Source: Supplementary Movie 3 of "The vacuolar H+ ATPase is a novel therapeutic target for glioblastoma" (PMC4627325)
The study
The authors measure subunits of the V-ATPase, a proton pump that acidifies cell compartments, in human gliomas, and test what reducing the subunit ATP6V1G1 or inhibiting the pump does in patient-derived glioblastoma cultures.

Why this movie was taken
It belongs to a set of time-lapse movies of primary human glioblastoma cells, started as monolayers at the second or third passage in stem-cell-permissive medium in 48-well plates. Cultures were left untreated, or transfected with a control siRNA or with RNA against ATP6V1G1. This file is probably the ATP6V1G1 knockdown, but nothing in the frames confirms the condition. Single grey panel, apparently transmitted light, with no fluorescent marker described. The methods give one image every 2 h over 72 h; the file has 33 frames, so its exact span is unsure. No clock or scale bar is printed.

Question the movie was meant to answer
How do the cells behave over about three days, and do they form spheres in this condition?

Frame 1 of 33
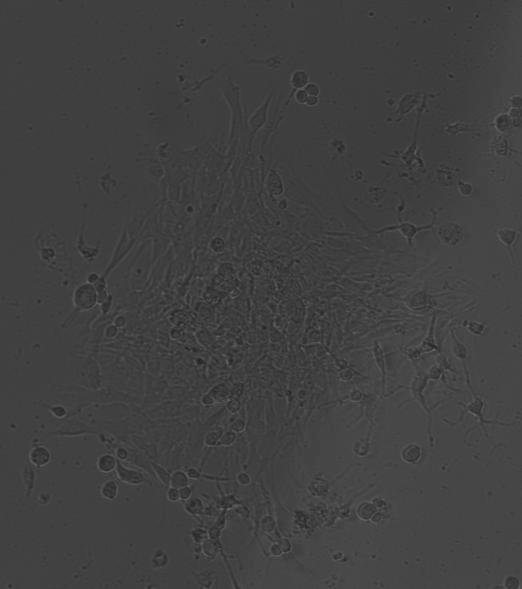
These are primary glioblastoma cells, taken from a patient's tumour and grown in medium that favours stem-like cells. Such cultures can hold both adherent cells, which grip the substrate through integrins and pull on it with actomyosin, and cells that round up, cohere and grow as floating neurospheres, a behaviour linked to self-renewal. The V-ATPase probably bears on that choice: by acidifying endosomes and lysosomes it supports receptor traffic, degradation and nutrient signalling. Its G subunits pair with E in the peripheral stalks, the stator that joins the ATP-hydrolysing and membrane sectors while the central rotor turns (PMC6131620). The movie asks whether cells probably depleted of G1 stay spread, gather into spheres or die.

At the start the culture is mainly an attached colony. Elongated cells overlap in a dense centre and align into bundles that fan outward, which suggests strong adhesion and shared tension. Around this colony, sparser cells extend long, branched processes, an astrocyte- or progenitor-like shape, some reaching toward neighbours. Rounded cells sit singly or in groups of two to four; they could be dividing, loosely attached or dying, and one frame cannot tell. Granular, ragged clumps near the colony's lower edge are probably dead cells and debris, perhaps from plating or transfection. No compact sphere has formed yet.

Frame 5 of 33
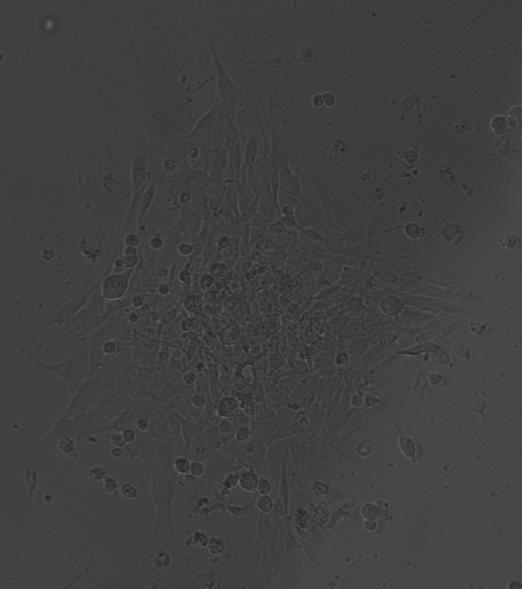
The culture is splitting into two fates: the cohesive colony keeps its grip and spreads, while the isolated branched cells fail. Over roughly 8 h, if frames are 2 h apart, spindle cells push out from the colony's upper tip and left flank, and broad, flat cells spread below, consistent with actin-driven protrusion and new integrin adhesions. To its right, most branched cells withdraw their processes within the first two or three intervals, leaving rounded bodies or granular, broken remnants. That looks like death, perhaps because they lack neighbours' survival signals; transfection stress or pump loss could also contribute, but no control is shown here.

Rounding is not always terminal: one round cell beyond the colony's lower right edge elongates and sends out a process in the last two frames. More small round cells now lie over the colony, especially on its left. They may be loosening, dividing or dying, and 2 h sampling could miss divisions. They remain scattered or in small groups, so no sphere has formed.

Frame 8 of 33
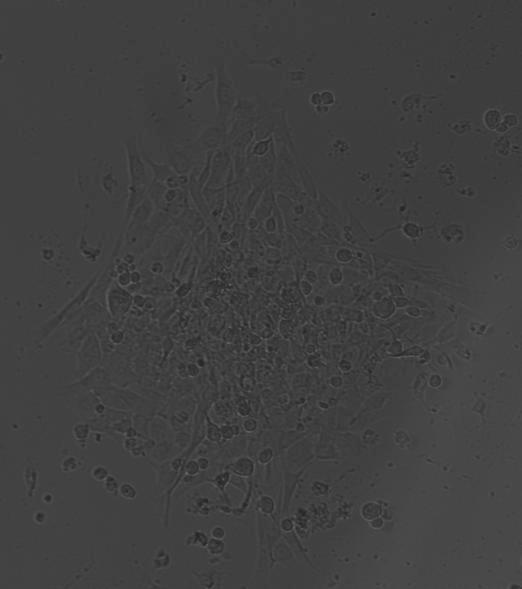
The colony is loosening into a more mobile, remodelling sheet while still holding its grip. Toward its upper tip, cells that ran as tight parallel bundles now show separate angular bodies joined by thin processes, and the right-hand fan thins and partly draws back as round cells appear among its strands. Adhesions are probably turning over faster, with actomyosin pulling in some cells while others keep protruding, as at the lower tip. These round cells could be dividing, detaching or dying; their increase alone does not show proliferation.

The cell beyond the lower right edge weakens the earlier hint of recovery: it keeps its process for one interval, then rounds and turns pale and granular, probably dying. A surviving branched cell farther up still extends a process toward the colony, so isolation is not uniformly lethal.

On the left flank, small round cells gather beside a large, deformed one. The group is loose, with separate outlines, not a compact sphere.

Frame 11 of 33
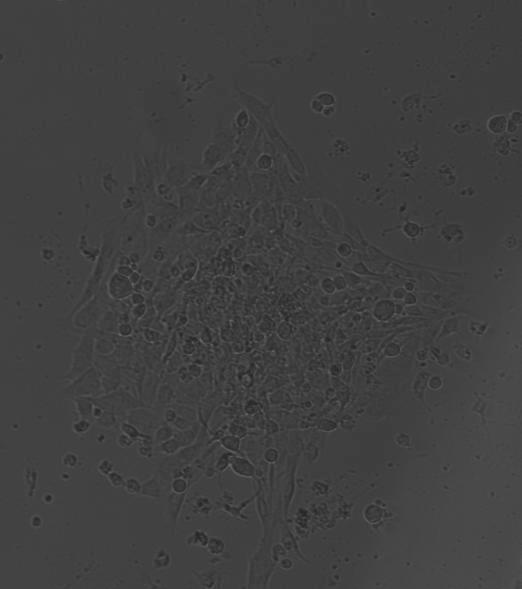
The colony's lower right margin is contracting while the rest of the colony keeps its area, so tension is winning locally rather than throughout the tissue. That margin draws inward, mostly in the last interval, and the flat cells there largely clear the substrate, while cells below narrow into a stalk still stretched outward. Cells are probably pulling on one another through junctions and actomyosin, and weaker adhesions give way first. A granular body outside this margin shifts inward and lies close to it by the end, perhaps hauled by an attached neighbour.

A taut, dark strand bridging a notch in the right margin survives two intervals, then is lost in the third, leaving a round cell and separate bodies; release under tension or death could explain this. The left-flank spindle first reaches farther out, then shortens by the end, and a large elongated cell now spans the upper tip, so protrusion continues.

The large deformed left-flank cell becomes round, with small cells still clustered beside it. Contraction could precede sphere formation, but the colony remains flat and spread. Without a control, its local retreat cannot be assigned to pump loss.

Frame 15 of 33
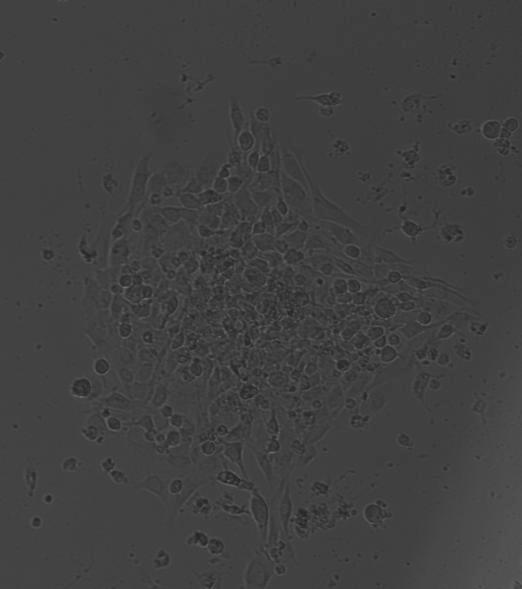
The colony is exchanging attachments rather than contracting uniformly: some margins let go while others advance. The elongated cell at the upper tip gives way to a knot of round cells, and by the end narrow cells project there again. At the lower left, one cell rounds up in the first interval and stays round. The stretched cells around it hold until the last interval, then draw back, leaving a second, larger and darker round cell beside it; adhesion release, mitotic entry or early death could each explain the newcomer. Meanwhile thin, flat cells extend back toward the cleared lower right, so the earlier contraction was local and partly reversible. A rounded cell near the stalk elongates and moves outward along it, perhaps using its neighbours as a track.

Beyond the upper tip, an isolated round group produces a spindle cell with a long process, showing that rounding can still be reversible without colony contact.

The large left-flank cell is gone from its cluster by the second interval; its fate is unclear. Round cells now stand out along the right and upper colony, but remain in loose groups, not a sphere.

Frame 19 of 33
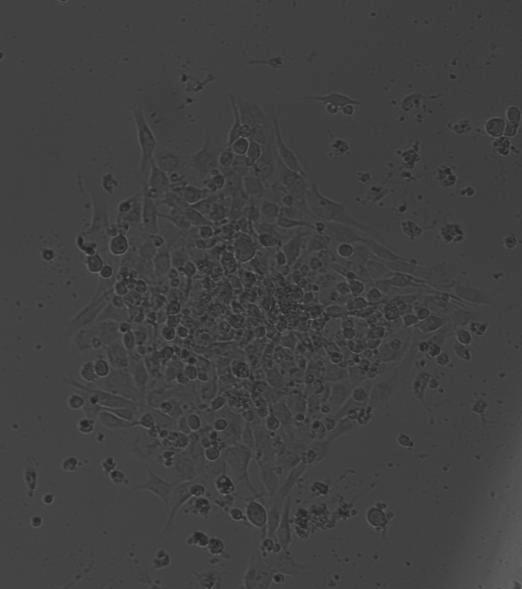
The colony is again gaining ground at its margins, with cells still cycling between spread and rounded states. At the upper left a spindle cell pushes steadily outward from about the second interval, and another extends beside the upper tip. Narrow cells also reach out from the left and lower left, so protrusion and adhesion remain active.

Of the two large round cells at the lower left, the darker becomes irregular, and then three smooth round bodies stand there; by the end one is paler and flatter. Division is a reasonable reading and favours mitotic entry over death, but a neighbour moving in is not excluded. Higher on the left flank, another cell rounds up and stays round to the end, perhaps in delayed mitosis or losing its grip.

On the right side, a large round body that had stayed smooth among the fan cells since the start, about 30 h, shrinks and turns granular after the first interval. So long a life argues against ordinary mitosis, and its end looks like death. In the stalk a stretched cell shortens into an oval, while to the right an isolated branched cell loses its processes and turns granular, probably dying. Loose round cells remain widespread, but the colony stays flat and no sphere forms.

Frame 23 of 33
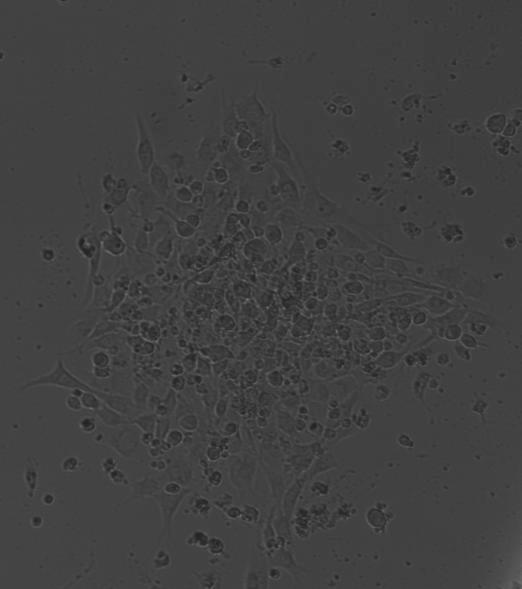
The colony is now sending out migratory cells while its round population follows different fates. At the lower left, a cell pushes a process outward over successive intervals, then builds a broad, branched front that still trails back into the colony. This steady advance suggests actin-driven protrusion gripping the substrate through fresh adhesions.

The oval cell in the stalk rounds, then shrinks to a granular remnant, so its shortening was probably an early step toward death rather than successful division. On the right margin, a flat cell's edge gives way within one interval to a smooth round cell, which in the next is paler and granular but still compact. It neither respreads nor shows daughters, so lost adhesion or early death fits better than completed mitosis. Near the right tip, a stretched cell apparently rounds up while its round neighbour later extends a thin process.

Beyond the upper tip, the isolated spindle cell soon loses its processes, leaving round bodies, so its recovery did not last. Round cells crowd the upper colony, but no sphere forms.

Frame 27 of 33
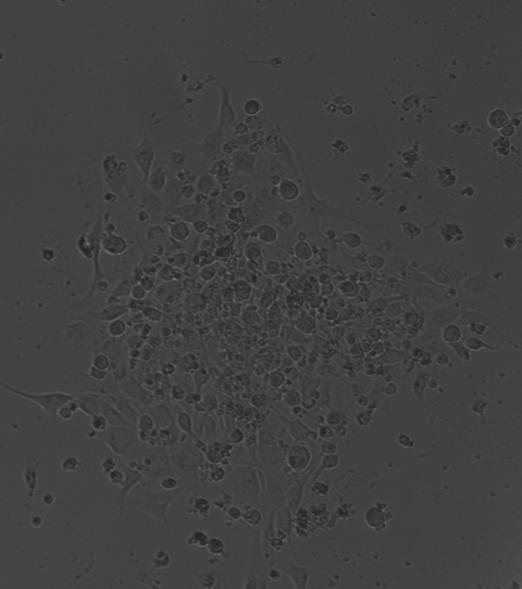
The colony is shifting toward a rounded state in its upper half and right side, although it still sends cells outward. Two cells near the upper tip lose their stretched or spread form within the first two intervals and then stay large, smooth and round to the end. If frames are 2 h apart, that outlasts typical mitotic rounding, so mitotic delay or failing adhesion is plausible. A tailed cell in the upper colony keeps its process for three intervals, then loses it. Some long cells along the upper edge of the right fan also give way to oval or round bodies, probably as adhesions release, while other strands of the fan stay stretched.

At the lower left, the migrating cell drops its branched front for a long tapering process and moves outward with neighbours trailing it, consistent with polarised migration. In the lower colony, a mottled cell rounds up in the first interval into a large body with an inner outline and stays so, perhaps vacuolated or enclosing another cell.

These round cells keep separate outlines over a flat base, so rounding has not become sphere formation.

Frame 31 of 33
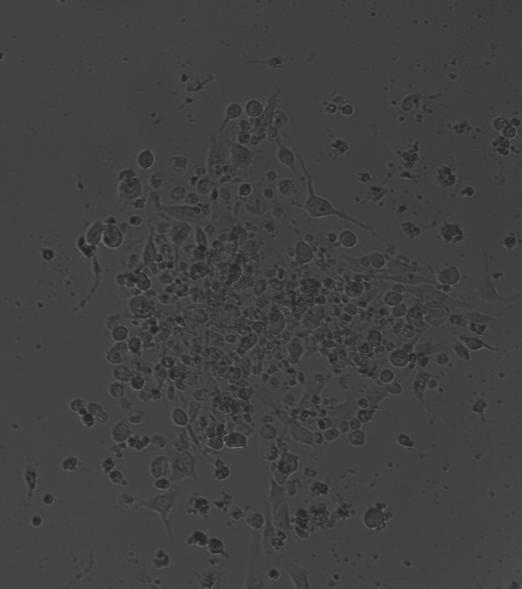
The colony's lower left front collapses, ending its most sustained outward migration. The leading cell broadens for one interval, then it and the flat cells behind it are gone in the next, leaving round bodies on cleared substrate; a flat cell higher on the left flank rounds up at the same time. So abrupt a loss across neighbours suggests a shared failure of adhesion, with tension pulling the cells back, though death is also possible. Loose-looking debris just outside stays exactly in place, which argues against a gross disturbance. The leading cell's process already reached the edge of view, so that one cell could have crawled out. A branched cell just below keeps its grip, now isolated.

At the upper left and upper tip, spindle cells shorten and round up. Protrusion persists elsewhere: along the upper right fan, a cell draws into a sharp spindle with long processes at both ends, and a branched cell now reaches out at the far right.

Rounded cells now start to fail. One of the two long-rounded upper cells disappears after about two intervals, leaving a smaller, paler body, and near the right tip a cell that had stayed round for many hours vanishes in the last interval beside coarse, granular material. Division, respreading and death cannot be fully separated. The colony is more ragged and rounded, but no compact sphere has formed.

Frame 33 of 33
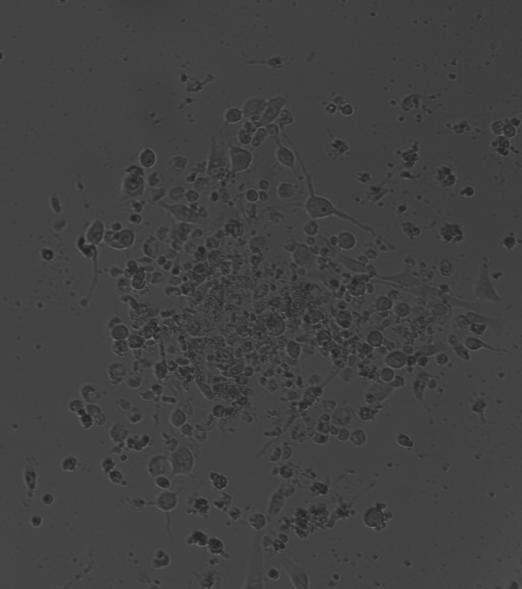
The colony ends by pulling in its lower margin while individual cells still switch between rounding and spreading. A granular knot and two rounded cells at that margin move inward within one interval and then hold there, leaving bare substrate between colony and stalk. Such a fast, local retreat fits tension overcoming weakened adhesions. At the top of the stalk, the large round cell with the inner outline, round for about 16 h by now, gives way to smaller bodies and granules. That looks more like death than division, although detachment is possible. A stalk neighbour shortens to a compact spindle.

The branched cell left behind at the lower left now rounds up, trailing a thin process, so its grip did not last. At the upper tip, by contrast, a persistently round cell becomes paler and flatter beside a broadening neighbour. This favours respreading, so prolonged rounding need not mean death.

The culture ends as a ragged, attached colony with loose round cells and debris, and no compact sphere. That answers the question for this field, but without a confirmed condition or control it cannot be attributed to G1 loss.

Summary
Glioblastoma cells balance integrin grip and protrusion against actomyosin tension, and this colony shifts slowly from spread toward rounded without losing much area. Times assume 2 h per frame. At 0 h, aligned, elongated cells fan out from a dense centre, with branched cells scattered around them. By 8–14 h (frames 5–8) most isolated branched cells have withdrawn their processes or fragmented, while the colony spreads and loosens. At about 20 h its lower right margin contracts locally, then partly re-extends by 28 h. From 36 to 52 h (frames 19–27) spindle cells still push outward, most persistently at the lower left, but round cells accumulate over the colony and some stay round for many hours. Between about 54 and 56 h (frames 28–29) the lower left front collapses within one interval. By 64 h (frame 33) much of the spread base has gone, leaving a ragged, granular core, separate round bodies and a few spread cells. Adhesion loss and death probably both contribute; division is rarely resolved.

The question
The movie answers the behavioural question clearly for this field, but the condition question only partly. No compact sphere forms in any interval. Frame 1 shows a flat, spread colony; frames 19 and 27 show many round cells that keep separate outlines above attached cells; frame 33 shows a ragged cluster with cleared margins rather than a smooth, cohesive ball. Cells instead spread, retract, round up and in some cases fragment. The two companion recordings, also without stated conditions, show what else these cultures do. In one, a smaller colony releases its spread cells within a few frames, at about 24–30 h, and stays a compact aggregate to the end, so a sphere-like mass can form well within this time. In the other, cells keep spreading and migrating and no sphere forms. Absence of spheres is therefore not unique to this file, and colony size and starting spread differ between fields. Since the frames do not confirm ATP6V1G1 depletion or say which companion is a control, the lack of spheres cannot be assigned to pump loss. Slower sphere formation, beyond the recording, also remains possible.

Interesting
1. Isolated branched cells fail early while the colony persists (frames 1–8). Neighbour contact or secreted factors may protect them, or they may be a more fragile cell type. In the sphere-forming companion, many branched cells outside the cluster also lose their processes, but later, so this is probably not peculiar to one condition. The difference is clear, its cause uncertain. Plating at graded densities, with conditioned medium and a caspase reporter, would test this.

2. Large round cells persist for many hours and then fare differently. One on the right stays smooth for about 30 h before turning granular (frames 1–18), one in the lower colony has an inner outline for about 16 h and then breaks into small bodies (frames 24–33), and one at the upper tip flattens again at the end. This could be mitotic delay, which in drug-arrested cells can last tens of hours (PMC13187299), vacuolation or one cell enclosing another. Similar large round bodies appear in the companion that spreads, so they need not reflect pump loss. Persistence is fairly sure, the interpretation weak. Chromatin and membrane reporters would separate these, with LysoTracker showing whether any vacuole is acidic; a control arm would test dependence on the pump.

3. Neighbouring cells at the lower left disappear together within one interval (frames 28–29). Tension shared through junctions could make adhesions fail collectively. Nearby debris does not move, which makes a physical disturbance less likely, though the leading cell alone could have left the view; confidence is moderate. Faster imaging with traction force microscopy, with and without myosin inhibition, would test it.

